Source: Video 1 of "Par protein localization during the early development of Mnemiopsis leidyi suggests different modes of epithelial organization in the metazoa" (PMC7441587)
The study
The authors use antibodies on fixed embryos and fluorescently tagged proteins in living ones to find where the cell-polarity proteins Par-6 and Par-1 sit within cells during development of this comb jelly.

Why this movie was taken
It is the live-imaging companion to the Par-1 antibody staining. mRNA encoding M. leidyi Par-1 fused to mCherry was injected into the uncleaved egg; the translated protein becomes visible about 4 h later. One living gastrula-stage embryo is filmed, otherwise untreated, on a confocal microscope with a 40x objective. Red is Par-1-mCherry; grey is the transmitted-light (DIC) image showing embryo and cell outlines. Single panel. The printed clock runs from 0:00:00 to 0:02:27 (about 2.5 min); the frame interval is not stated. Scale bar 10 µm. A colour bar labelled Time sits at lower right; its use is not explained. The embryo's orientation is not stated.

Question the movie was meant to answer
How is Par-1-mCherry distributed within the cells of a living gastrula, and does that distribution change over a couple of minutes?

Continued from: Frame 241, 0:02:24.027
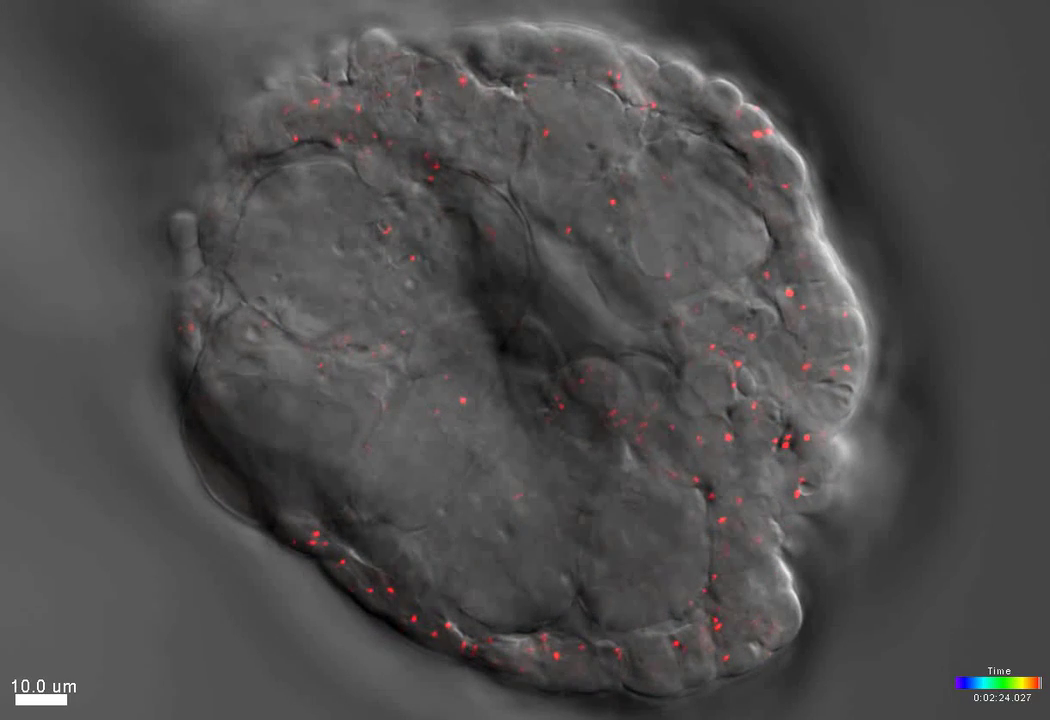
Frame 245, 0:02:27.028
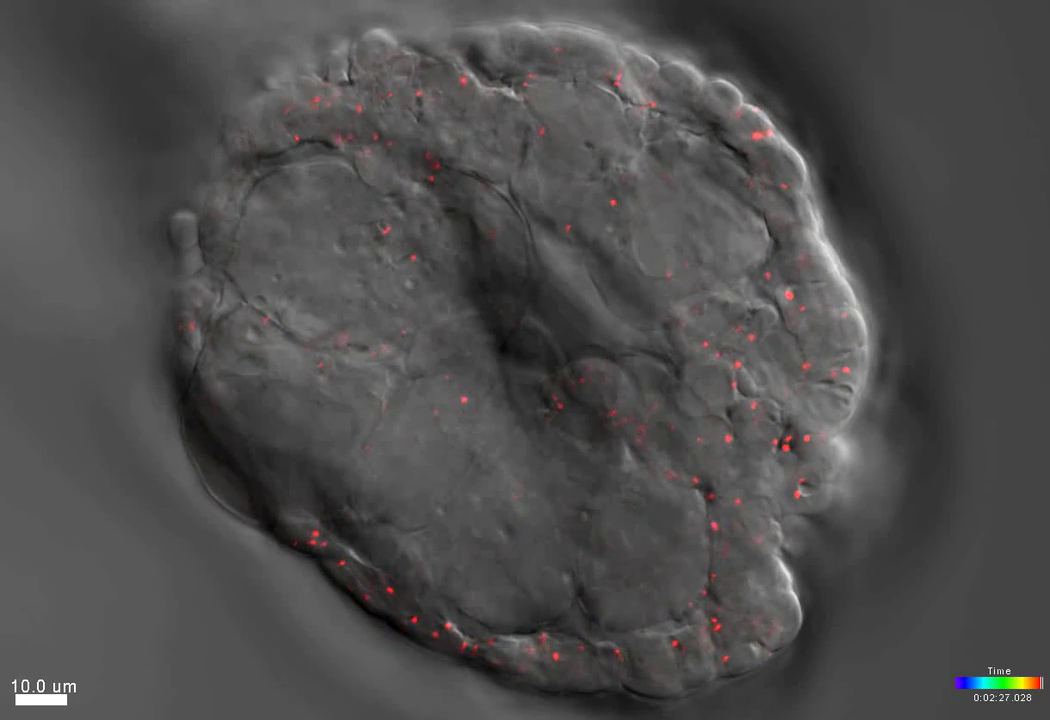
Par-1-mCherry ends the movie as separate spots. Most hold their places over these last 3 s, while a few shift by 1-2 µm. The bright spot just inside the bulging cell now lies on its border with the large yolky cell, about 2 µm away (roughly 0.6 µm/s), while spots above and below it on that border stay put. If it is the same spot, it has reversed, so my reading of a one-way departure from the border looks wrong. A vesicle or assembly moving back and forth could explain this, but so could diffusion.

Among the inner small cells, one spot moves about 1.3 µm while its neighbours barely move, which excludes embryo drift. A faint rim spot brightens in place, and another appears at the margin of the large rounded cell beside the cleft, probably through focal entry. The curved signal there persists more compactly, leaving a vesicle possible.

Across the whole movie, positions change within seconds, but this section shows no stable basolateral Par-1 domain. Overexpression or tag artefacts remain possible. No cell divides.

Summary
This gastrula's small rim cells, probably micromere derivatives, surround larger yolky cells, probably macromere descendants. In other animals' epithelia, Par-1 kinase typically marks the basolateral cortex, with aPKC excluding it from the apical side (PMC4476184). Here Par-1-mCherry appears as separate spots of about 1 µm from 0:00 to 2:27, densest among small cells and sparse inside large ones. Most traceable spots stay within 1-2 µm of their places over about 20 s, while a few shift several micrometres at about 0.2-0.8 µm/s if their identities are right. Some of these reverse: an outer-rim spot ran about 4.5 µm outward by 0:36 and came about 3 µm back by 1:15, and a spot at the large cell's edge moved about 2 µm by 0:21 and largely returned by 0:39. An outer-rim cluster formed by 1:18 and persisted, reorienting, to the end. A row formed along the protruding cell's lateral border by 1:36; its two middle spots kept their spacing to 2:24 while others came and went. From 2:06 spots lay along the border between the large yolky and bulging cells; one apparently left and returned. Many appearances and losses probably reflect focal passage. No cell divided and the tissue kept its arrangement.

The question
Partly answered. Par-1-mCherry is distributed as discrete spots, some within the cytoplasm and some beside cell borders, with no continuous basolateral band and no consistent apical or basal bias; the frames at 0:00, 0:39, 1:18, 2:06 and 2:27 all show this. Individual positions change within seconds, as relative movement between neighbours shows around 0:21 and 2:00-2:27, but the overall punctate pattern does not. Rows on lateral borders at 1:36-1:48 and 2:06 are the nearest approach to cortical localization, and they remain broken. The study's companion stack of a 24 h animal also shows Par-1-mCherry as spots and clumps without continuous cell outlines, so the pattern is not peculiar to this embryo. One drifting optical section, sampled every 3 s without membrane, apical or mCherry-only markers, cannot establish the spots' identity, exclude weak diffuse or cortical Par-1, or show that endogenous protein behaves alike. In a sea anemone, overexpressed mCherry-tagged Lgl, another basolateral protein, does reach the basolateral cortex (PMC4476184), so tagging and overexpression need not prevent such localization, though that is a different protein.

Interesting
1. Small cells hold more spots than yolky cells throughout, about 14 per 1000 µm² in dense small-cell areas against about one or none inside the large cells. Yolk could exclude them, or inherited mRNA or translation could differ. I am confident of the pattern in this section, not its cause. Z-stacks with co-injected untagged fluorescent protein would separate exclusion from expression.

2. Spots sometimes line up at lateral borders, at the protruding cell (1:36-2:24) and beside the yolky cell (2:06-2:27). Two middle spots at the protruding cell stayed about 4 µm apart for some 50 s, while the bright spot beside the yolky cell slid along its border and then left it. This could mean membrane docking or a cytoskeletal track; focal tilt is a serious alternative, so confidence is low to moderate. Fast volumetric imaging with membrane and microtubule markers, then nocodazole or latrunculin, would test it.

3. The outer-rim cluster formed by 1:18 as one spot moved inward and others came up around it, but the second spot approached only partly and faded. The cluster then persisted for over a minute, and the spot beside it at 2:24 appeared without the cluster dimming. It could be clustered vesicles, a condensate or an overexpression aggregate; confidence in true joining is low. Photobleaching would test exchange; endosome and lysosome markers, lower mRNA doses, another tag and comparison with antibody-stained endogenous Par-1 would test identity and artefact.

